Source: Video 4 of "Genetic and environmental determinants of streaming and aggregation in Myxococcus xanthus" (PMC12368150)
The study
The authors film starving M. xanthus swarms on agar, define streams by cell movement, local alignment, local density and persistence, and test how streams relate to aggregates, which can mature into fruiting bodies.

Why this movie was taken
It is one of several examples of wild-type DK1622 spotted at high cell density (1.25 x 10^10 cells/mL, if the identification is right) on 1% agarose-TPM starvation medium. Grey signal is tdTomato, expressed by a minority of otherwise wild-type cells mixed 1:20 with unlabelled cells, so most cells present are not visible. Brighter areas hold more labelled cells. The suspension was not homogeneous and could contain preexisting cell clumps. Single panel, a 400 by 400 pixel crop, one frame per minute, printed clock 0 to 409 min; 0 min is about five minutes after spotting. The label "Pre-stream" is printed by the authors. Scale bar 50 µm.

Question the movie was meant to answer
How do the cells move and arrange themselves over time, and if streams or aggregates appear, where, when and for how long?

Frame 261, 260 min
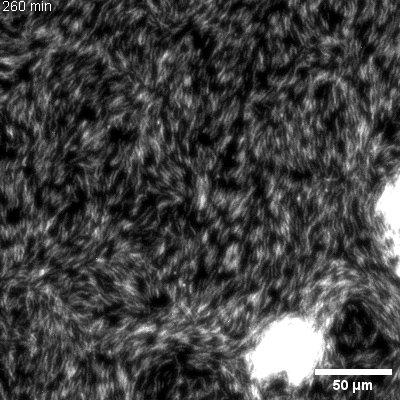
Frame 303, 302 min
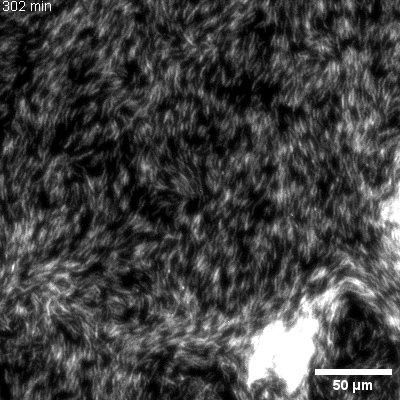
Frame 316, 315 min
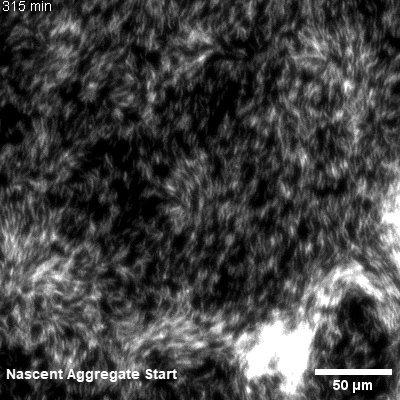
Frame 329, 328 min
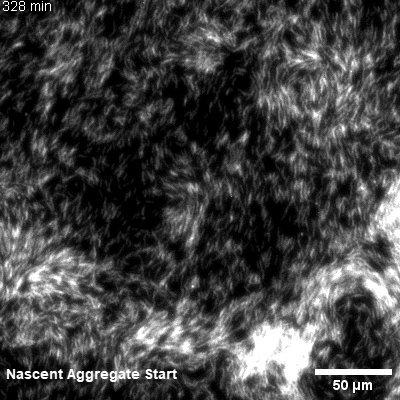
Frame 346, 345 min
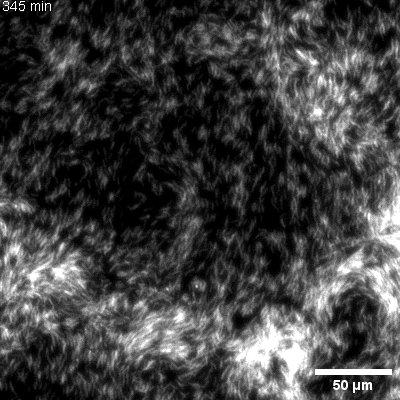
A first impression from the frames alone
Both later gatherings appear to arise where cell orientations already clashed 25 to 50 minutes earlier. Seen: around 257-268 min, while labelled density is still nearly even, rods at the future central cluster already splay into a small fan. A fan-like pattern is visible near the same place at 280 and 292 min, and the cluster at 315 min is itself fan-shaped. At 268 min a bright junction and an oblique seam between differently angled domains appear at the left edge, and the lower-left sheaf brightens at nearly the same place from 292 to 315 min. Known: in other work on thin M. xanthus layers, comet-like orientation defects collect cells and start new layers, while trefoil-like defects open holes. Inference: alignment mismatches left by the stream may choose where crowding starts, so the stream could pattern aggregation through its defects and not by delivering cells along its axis. The notes follow density and shared axis but not these precursors.

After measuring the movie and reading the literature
Orientation defect sits where one cluster later forms
In this film of starving bacteria, a short-lived cluster appears beside a comet-shaped mismatch in cell orientation that had stayed in place for about 100 minutes, but across six films only 18 of 55 such lasting mismatches gathered cells strongly, no clear excess over chance.

In a dense sheet of rod-shaped cells, alignment cannot be perfect everywhere; what remains are point defects, comet-like (+1/2) or three-fold (-1/2). The first reader suspected that such mismatches chose where this starving swarm later crowded.

The general claim fails its test. Across six movies, 55 persistent comet defects were followed into aggregation onset: 33 gained more label than the median site (p 0.09) and 18 exceeded the 75th percentile, where about 14 are expected (p 0.12). Correlations combined over movies give p 0.16, and p 0.74 without this movie. The link is significant in 2 of 6 movies (this one and Video 2), absent in Videos 5 and 6, and trends negative in Videos 3 and 1. Each crop is centred on an aggregate, yet comet defects are only marginally close to that centre (p 0.07).

One of the two named sites does hold up. At the centre a comet defect, with a -1/2 partner about 12 µm to its left, was present in 82-86% of frames over 205-305, more than at 98% of sites, and is visible by eye as a fan. It preceded the cluster by about 100 minutes, longer than claimed, with a dip in detection at 271-285. Density there was below the median until just before onset; then label within 15 px doubled as the surrounding ring and the -1/2 side emptied. The whole patch lost label meanwhile, so this is a short local gathering inside a draining area. The lower-left site is weaker: a seam is visible, but the gain peak lies 41 px from the nearest persistent comet defect and the area was already brighter.

Within this field, places where comet defects lingered gained more at onset (r 0.23-0.29, p 0.001-0.014), but the link is gone 45-60 minutes later and -1/2 defects predict nothing significant.

The source paper largely anticipates this: such defects were occasionally seen where an aggregate then appeared, similar ones led nowhere, and most aggregates had none. Its Fig. 3H shows this aggregate without a defect map, and the supplement calls it initiation in a single stream. The nearest other paper opened, PMC11754464, already reports influx at +1/2 defects, holes at -1/2, and layers at only some defects. What is added is timing for one defect and counts that agree with the authors' caution.

Seen: position, persistence, label redistribution. Untested: cause, cell flux, height, and both mutants. Read it as one plausible local case of a known mechanism, about 40% likely causal, not a rule for where aggregates form.

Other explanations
1. Coincidence (about 30%): 8 persistent +1/2 defects in the field; 13% of sites lie as close to one as the crop centre does. For: pooled tests are null. Against: r holds at three smoothings in main.
2. Shared cause (about 20%): preexisting clumps, dark patches and domain boundaries fix both defects and density. For: many defects ring the lower clumps and dark holes. Against for the centre: no visible clump there at f215-304; +1/2 occupancy uncorrelated with early density in main (r 0.03).
3. The cluster made the defect (under 5% for the centre): the defect leads the density rise by about 100 min. Possible at the lower-left sheaf, which was already slightly bright.
4. Stream flow along its axis, or a remnant left as the surroundings drained (not excluded, can act together with a defect): the authors class this as within a single stream, and label within 70 px fell from 709 to 598. Pure remnant is disfavoured because label within 15 px doubled. Cell flux not measured.
5. Detection artefact (under 5% for the centre): controls pass, fan visible by eye. The close +/- pair is neutral at distance, so it is a local fan, not an isolated defect.

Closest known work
Nearest opened, PMC11754464 (Nat Commun 2025): M. xanthus +1/2 defects draw net influx and start second layers, -1/2 favour holes; nucleation is rare and stochastic, and some +1/2 regions form no layer. Same: gain at the +1/2, emptying at the -1/2, only some defects fire. Differs: thin layers with height, polarity and traction data; here a thick starving swarm with label density only.
PMC12368150 (source, opened): states the same occasional co-location and its inconsistency in words.
What is left as new: timing (about 100 min) and local label shift for one defect, and the counts (18 of 55; 2 of 6 movies) behind the authors' sentence.
Copenhagen et al. 2021 (Nat Phys): not found in the open search; known only through the two above.
PMC11135144 (abstract only): defects and flows in multilayered swarming bacteria; no aggregation in the abstract. PMC7363006: seen in search, not opened.

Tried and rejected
General rule that persistent +1/2 defects gather cells: 33 of 55 above median, 18 of 55 above 75th percentile, Stouffer p 0.16, null. -1/2 defects as void predictors: no significant association in any movie, although two lie in the main void. Late gain (T+45-60): no positive association. Crop-centre distance: Fisher p 0.07, inconclusive. Alignment order in place of defects: r -0.24 in main, -0.09 to 0.11 in Videos 2, 3, 5. Pooled gain on the comet's head side 0.35 +/- 0.14 at onset, but by T+45-60 head -0.09 and tail 0.39, so no stable side rule. Splices, duplicates, focus loss in key frames: none found. No multiplicity correction, so p 0.01-0.03 is suggestive only.

